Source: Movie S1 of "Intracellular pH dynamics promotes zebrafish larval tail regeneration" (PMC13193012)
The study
The authors measure intracellular pH in larval zebrafish tails before and after amputation, perturb it with EIPA (an inhibitor of Na+/H+ exchangers) or acidic medium, and examine regrowth, proliferation, inflammation and immune cell behaviour.

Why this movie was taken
It is a pre-amputation recording for the neutrophil tracking experiments. The larva, about 3 days old, is Tg(mpx:dendra2); Tg(cdh1:cdh1-tdTomato), anaesthetised and mounted in agarose. Neutrophils (mpx:dendra2) are orange to yellow; cell membranes (cdh1-tdTomato) are grey. Single panel; each frame is a registered maximum projection of a spinning-disk confocal stack. One frame every 2 min, 10 frames, printed clock 00:00 to 00:18 (hh:mm). Scale bar 50 µm. Filmed at room temperature (21 to 23°C). Unsure: the clock fits both unamputated movies, so the treatment is either 1% DMSO (vehicle control, Movie S1, favoured by likely file order) or 200 µM EIPA (Movie S3); nothing in the frames says which.

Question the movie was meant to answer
Where are neutrophils in the tail before any amputation, and how, if at all, do they move over this period?

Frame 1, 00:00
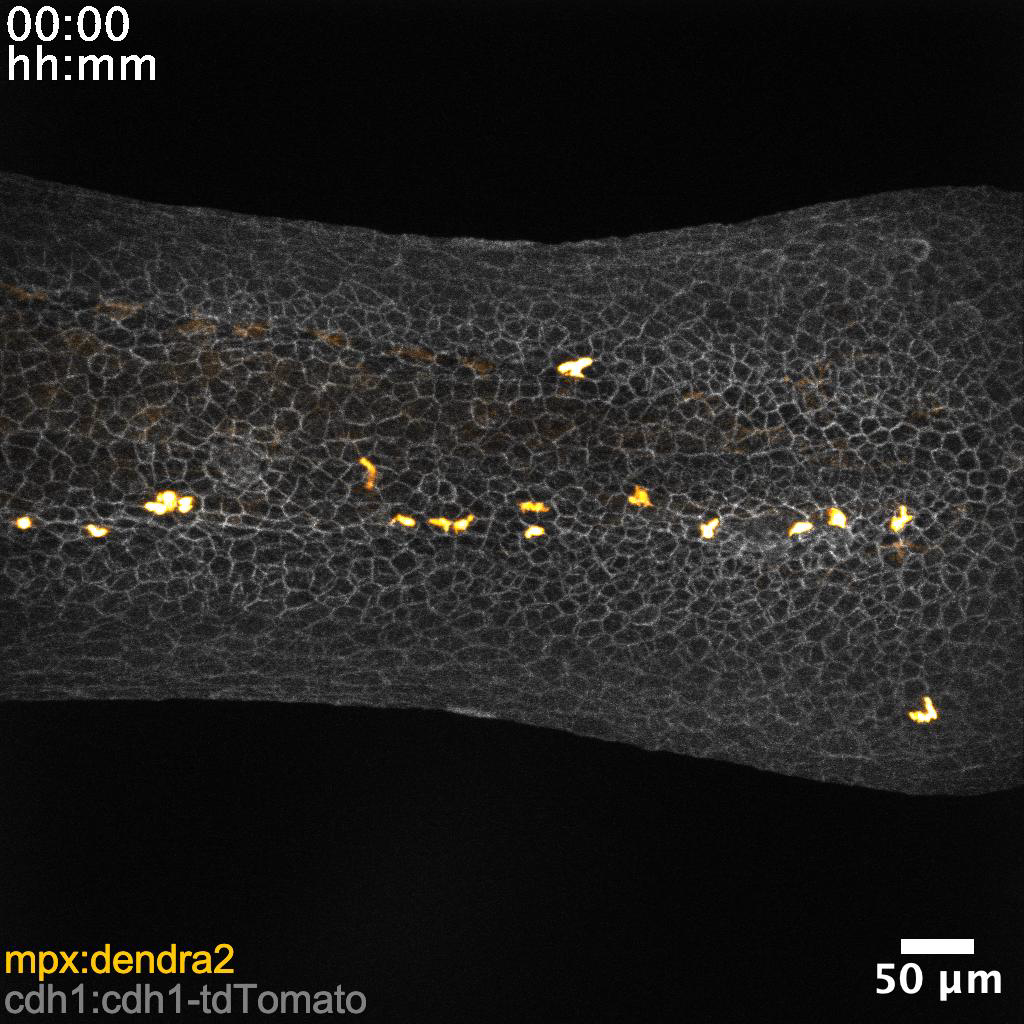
The larval tail is at rest and intact, with most of its neutrophils stationed along one line at the edge of the axial muscle rather than spread through the fin. The skin, outlined by E-cadherin-tdTomato at cell junctions, forms a continuous polygonal sheet over muscle, notochord and vessels, and it flattens into the fin folds with no gap or wound.

Of roughly 17 or 18 mpx:dendra2 cells, all but two lie on or near that line. It is probably the ventral border, where the caudal vessels and blood-forming caudal hematopoietic tissue run. In other zebrafish work, this tissue makes and stores neutrophils, and some leave to patrol. One cell sits near the opposite muscle border and one far out in the fin fold, so a few are already away from the main row. Several are compact, while others are elongated or bent, which suggests crawling but cannot prove it in one frame. The projection also hides whether a cell is inside a vessel, in tissue or in the skin. The much dimmer patches are probably autofluorescence, perhaps from pigment cells.

Wounding normally draws neutrophils in by chemotaxis. This recording sets the baseline for that response: whether they stay put, wander or travel directionally before amputation.

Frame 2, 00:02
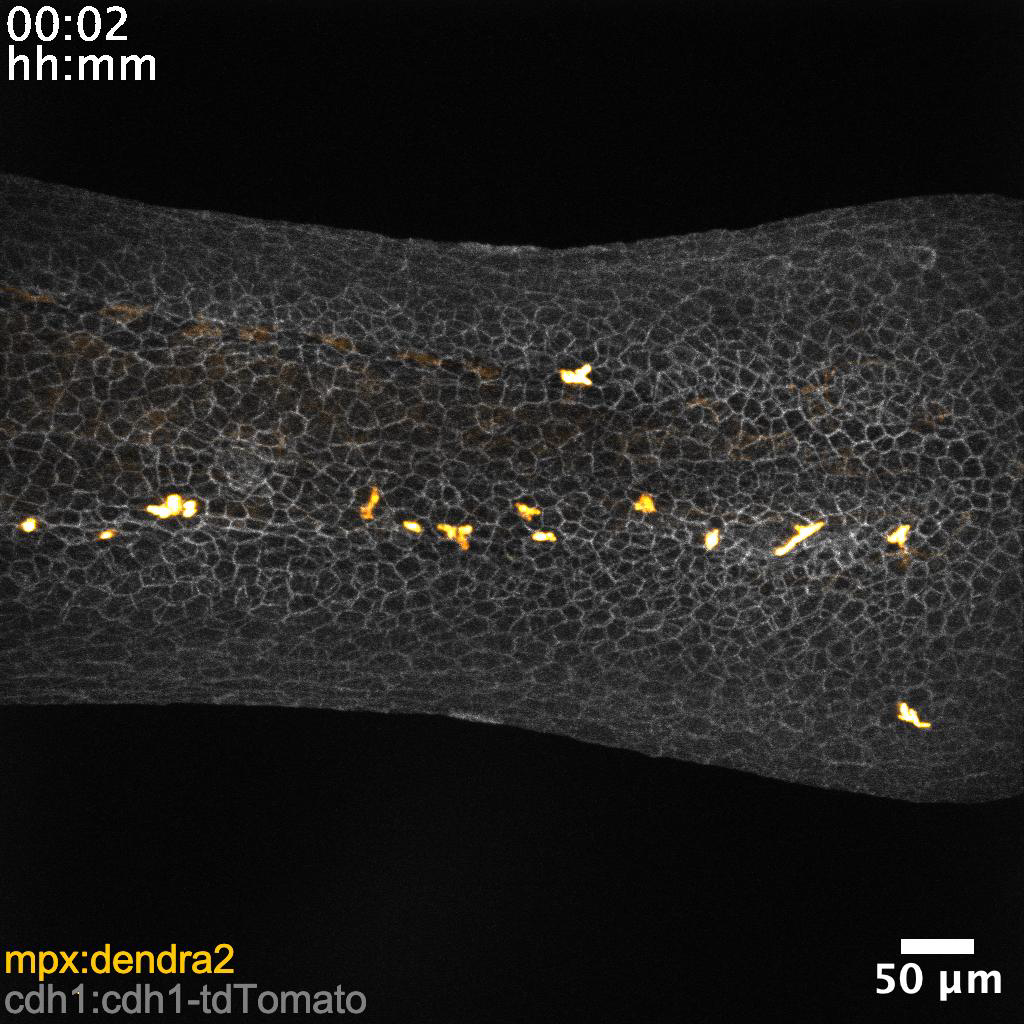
Neutrophils in the uninjured tail are already motile, but only some of them, and with no shared direction. The skin mosaic stays continuous, and the whole tail shifts by several micrometres, so movement has to be judged against the epithelium.

On that basis, the cell set in from the muscle edge travels about 15-20 µm toward the main row. The fin-fold neutrophil shifts about 10-15 µm toward the trunk and changes its protrusions. Two neighbours near the tail tip are replaced by one oblique streak about 40 µm long. That is long for one neutrophil, so it is probably both cells stretched and touching, although one may have left or be overlapped.

Most others keep their place, and several of these reshape. Speeds of several µm/min and remodelled outlines fit actin-driven amoeboid crawling rather than transport in blood flow, supporting the crawling suspected earlier. This looks like local patrolling, but one interval cannot separate wandering from guidance.

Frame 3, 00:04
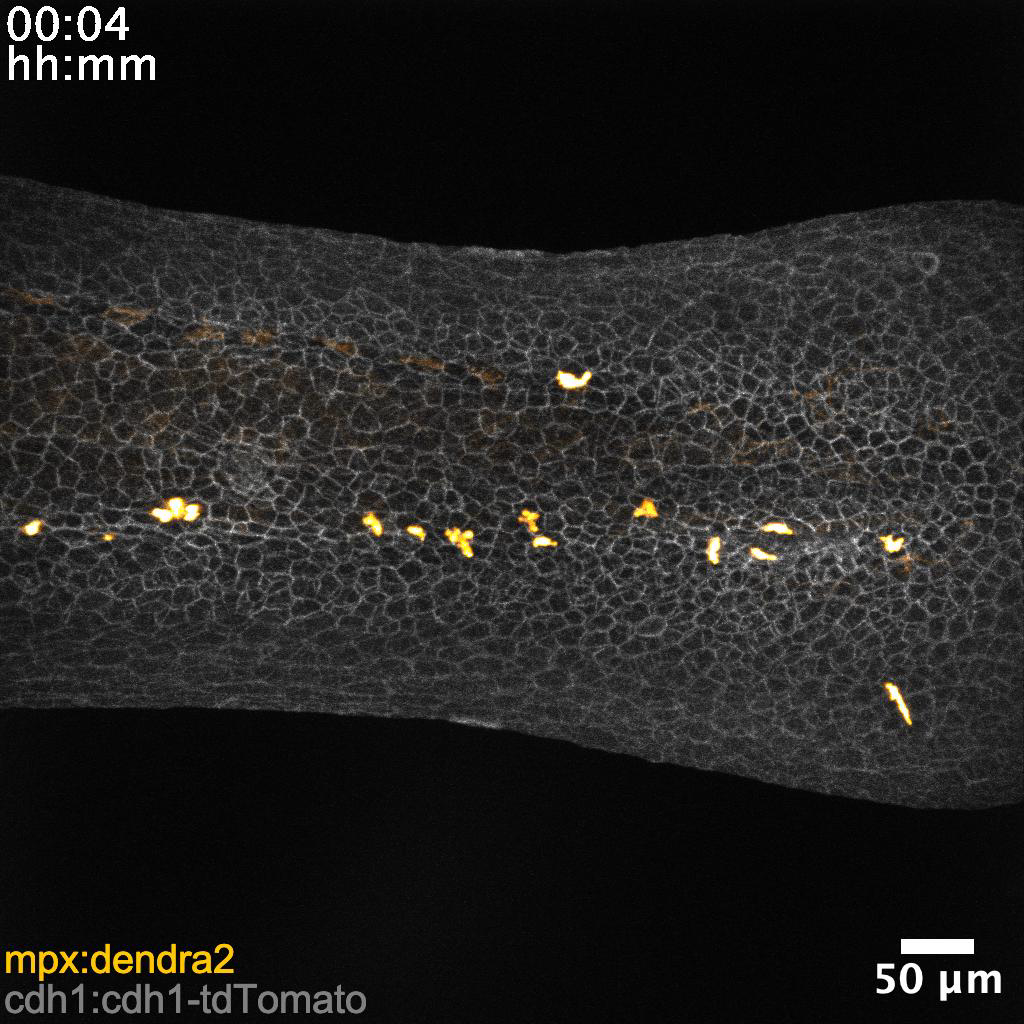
The neutrophils keep crawling through intact tissue, and the long streak near the tail tip now resolves into two cells, supporting the earlier reading of a brief contact. The pair lies about 20 µm apart, and both cells have moved trunkward by very roughly 20 µm. Contacts like this are therefore short-lived here and leave both cells motile, with no sign of the lasting swarms described at wounds.

The fin-fold neutrophil advances another 15-20 µm toward the trunk and main row, relative to the skin, and straightens into a rod about 30 µm long. A second step in much the same direction suggests persistent polarity, with its narrow form probably imposed by squeezing through fin matrix or between epithelial layers. One neutrophil just inside the muscle edge shifts about 10 µm toward the row.

Most others, including the trunkward cluster, stay put or only reshape, so several trunkward movers do not establish a shared attractant. The skin remains continuous.

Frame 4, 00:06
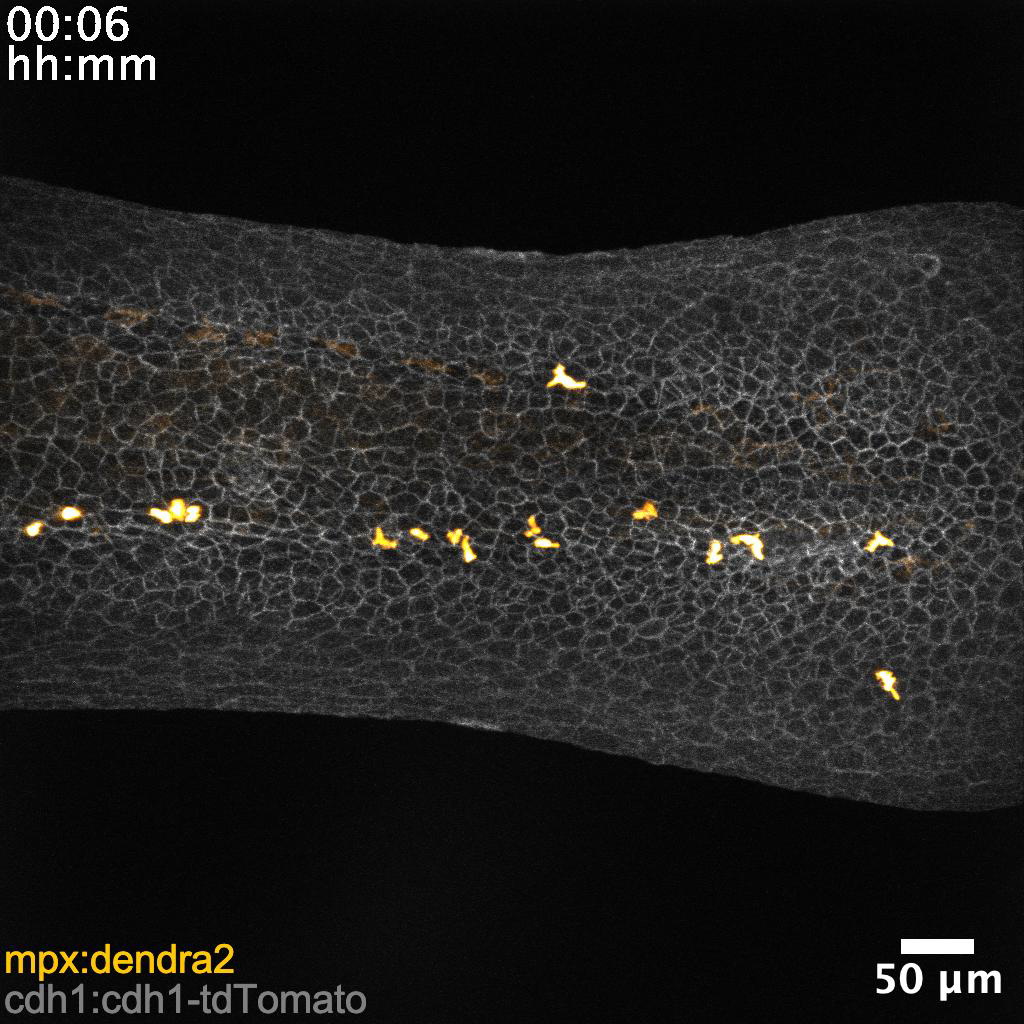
Neutrophils continue their uncoordinated patrol, and the pair near the tail tip has apparently met again, forming one hooked outline about 10-15 µm nearer the trunk. My reading of a brief contact should therefore become repeated contact, though the projection could simply overlap them.

The fin-fold neutrophil takes a third step in the same direction. Its trunk-facing end advances about 10 µm and broadens while its rear draws in further, leaving a thin tail. This is the shape expected of an actin-rich leading edge and a myosin-contracted uropod.

The most distal cell in the row moves about 10 µm trunkward and branches. The cell that began inside the muscle edge takes a third step too, about 12 µm mostly finward and partly tailward, and now reaches the row. Its steady course across the tail, while others run along it, argues against a single tail-wide cue.

A bright neutrophil also appears near the trunkward end, and a dim spot about 30 µm away has all but gone. The spot had been fading in place since the first frame, so it more likely sank out of view than crawled to the new position. The bright cell may have arrived by blood flow or entered the imaged depth. The trunkward cluster holds its place.

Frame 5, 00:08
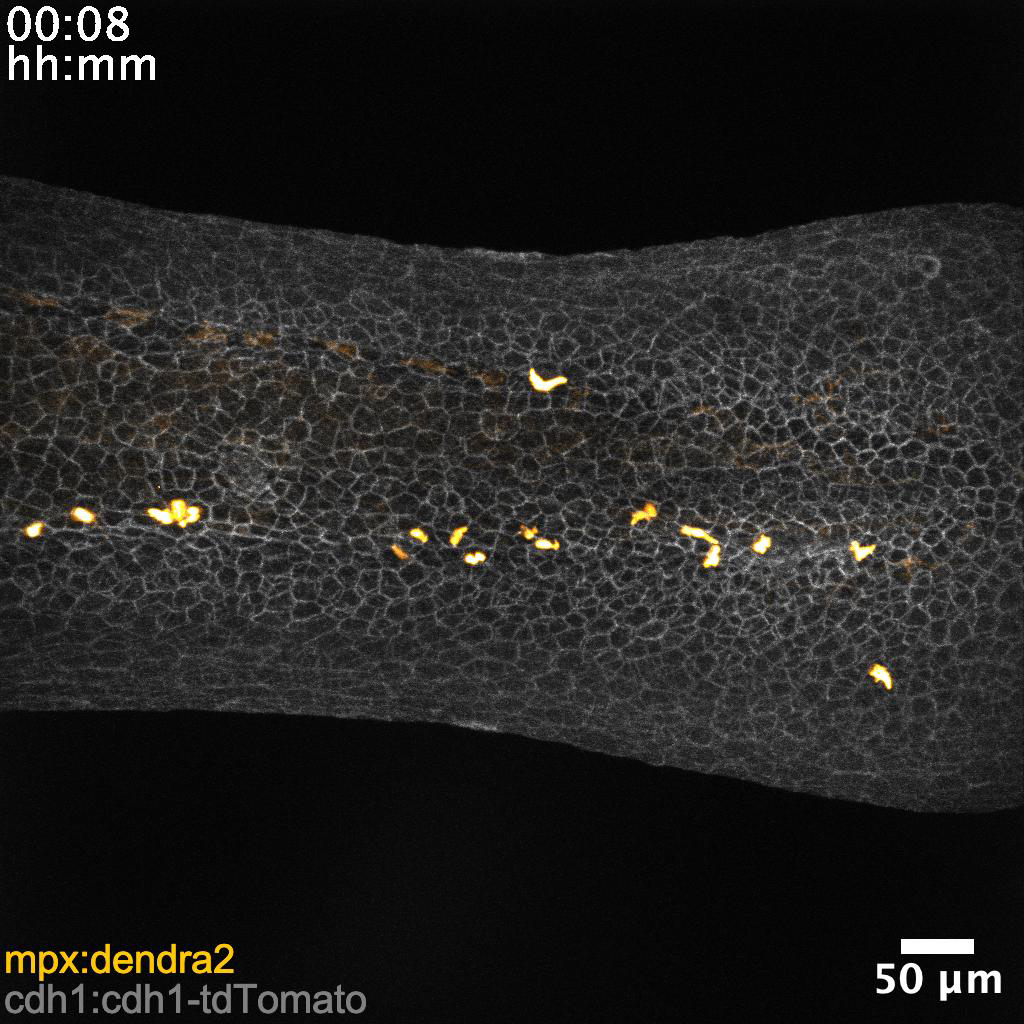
Neutrophils keep patrolling and changing partners. The hooked outline near the tail tip splits into a rod and a compact cell about 40 µm apart, so it was two neutrophils, as suspected. The rod's front advances roughly 30 µm trunkward, about 15 µm/min and the fastest run so far, and its rear now meets or overlaps the next neutrophil, while the compact cell stays near the old position. So one partner polarises and leaves while the other lingers, which suggests each cell's motility is switched on independently. Two mid-row neighbours that had been touching also come apart.

The fin-fold neutrophil slows: its front gains only about 5 µm while its thin tail withdraws, probably as myosin contraction brings the rear forward. The most distal cell of the row and the cell at the opposite muscle border each move about 12 µm trunkward. However, a cell near the trunkward end moves about 10 µm tailward. The cell that started inside the muscle edge has now crossed the middle of the row: it moves about 13 µm tailward and finward while dimming, perhaps because it passes deeper. These divergent paths, through unbroken skin, again argue against one tail-wide cue. The trunkward cluster still holds its place.

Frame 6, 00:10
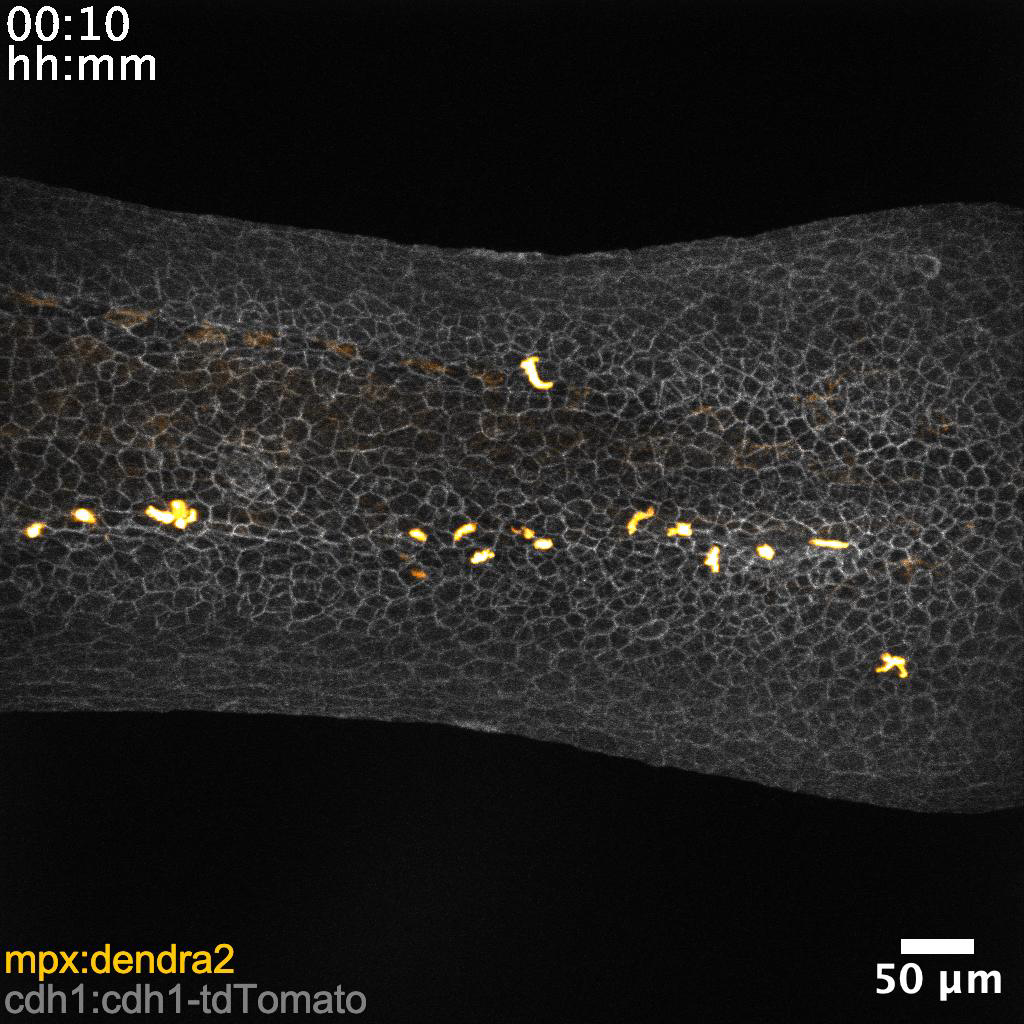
Individual neutrophils are switching between running and probing states, and the fin-fold cell has lost the polarity I called persistent. Its head-and-tail shape gives way to about four protrusions, and its body shifts roughly 10 µm tailward and toward the row, partly reversing its path. Competing actin-driven fronts would explain this pause to reorient, so its directed run lasted only several minutes.

The most distal row neutrophil does the opposite: its branches resolve into a narrow rod about 25 µm long, which moves roughly 23 µm trunkward, its fastest step yet. Its alignment with the row suggests it is crawling along a vessel or tissue border. The former pair's rod withdraws its rear and rounds up, breaking contact with its neighbour. The cell at the opposite muscle border turns finward, while the dim mid-row cell continues about 20 µm tailward and finward, still probably deeper. The trunkward cluster only reshapes and the skin stays unbroken, so asynchronous patrol still fits best.

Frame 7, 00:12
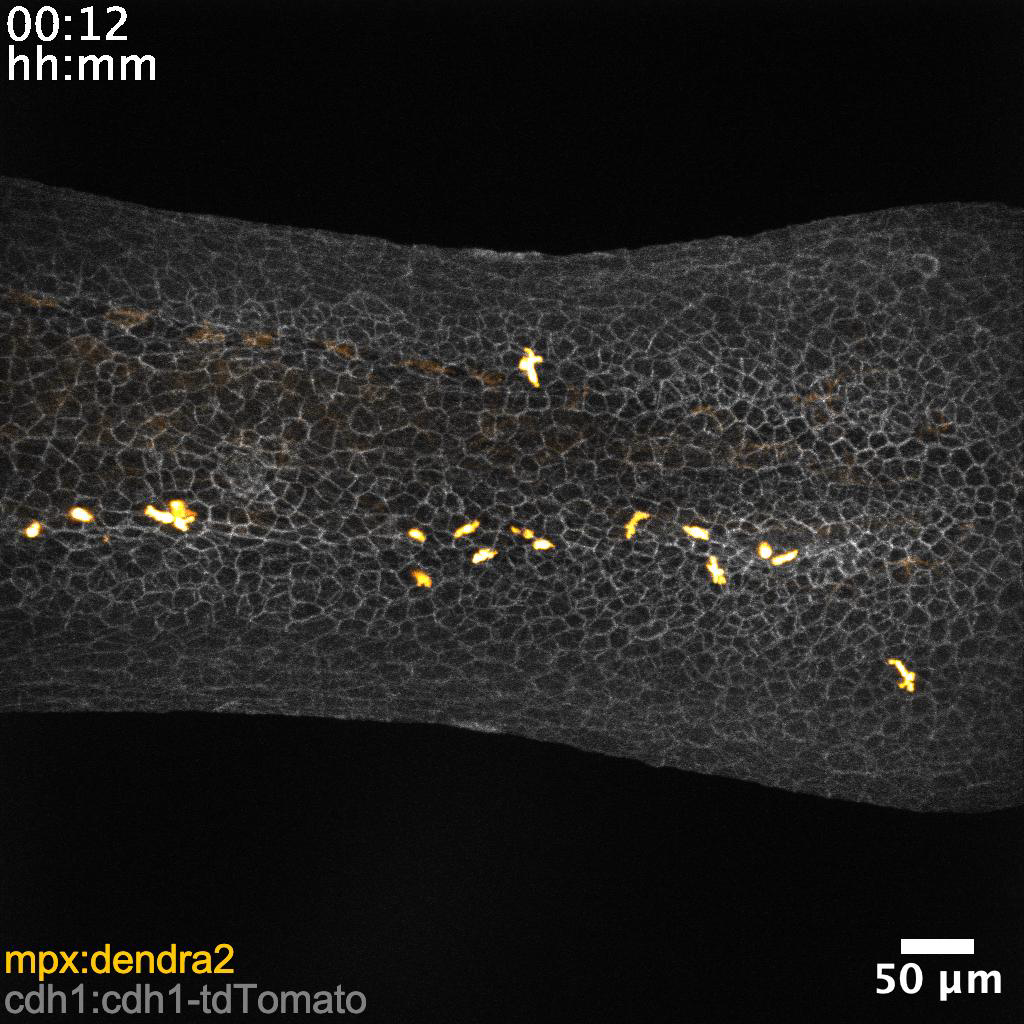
Fast runs and reversals now coexist along the same row, which points to each neutrophil controlling its own polarity. The most distal row cell extends its run by roughly 30 µm, assuming it is the rod that now lies almost against the compact cell trunkward of it. At about 15 µm/min, this equals the former pair's fastest run, and is still within crawling speed. Its tilted path is less neatly aligned with the row, which weakens my vessel or border guidance idea.

The former pair's rod, rounded before, elongates again and moves about 12 µm tailward, undoing part of its advance. The fin-fold neutrophil settles its competing protrusions into a bulky end facing tailward and finward and a thin end facing the trunk. With a shift of about 11 µm, its probing has apparently ended in a reversal of polarity.

The opposite-border cell branches and barely moves. The dim mid-row cell, now on the fin side of the row, brightens almost in place, probably by rising into better view, as the depth reading predicts.

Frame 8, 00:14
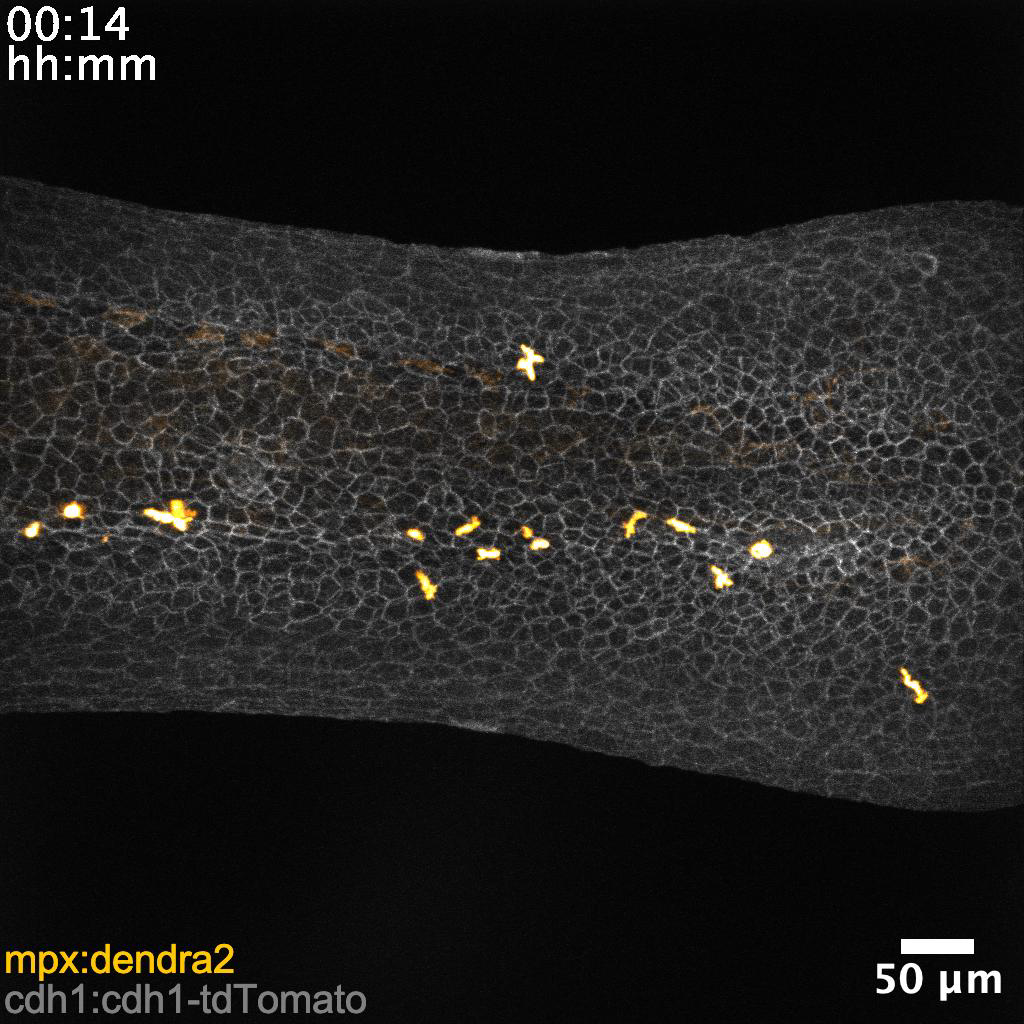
Neutrophil runs continue to start, stop and reverse one cell at a time. The fast rod from the distal end of the row no longer shows separately: one rounder, larger body about 14 µm across sits where its compact neighbour was. The rod has probably stopped against that cell and the two overlap, though it may have left or sunk out of view.

The fin-fold neutrophil commits to its reversal. Its tailward-finward end advances about 13 µm, its trunk-facing end follows by about 10 µm, and it straightens, as expected once one actin-driven front wins and the rear contracts in step. The former pair's rod turns back again, moving about 12 µm trunkward, so it oscillates along the row.

The once-dim mid-row cell stretches to about 20 µm and pushes finward, consistent with renewed crawling nearer the surface. The opposite-border cell keeps several arms but barely moves. With the trunkward cluster in place and the skin unbroken, local patrol still fits best.

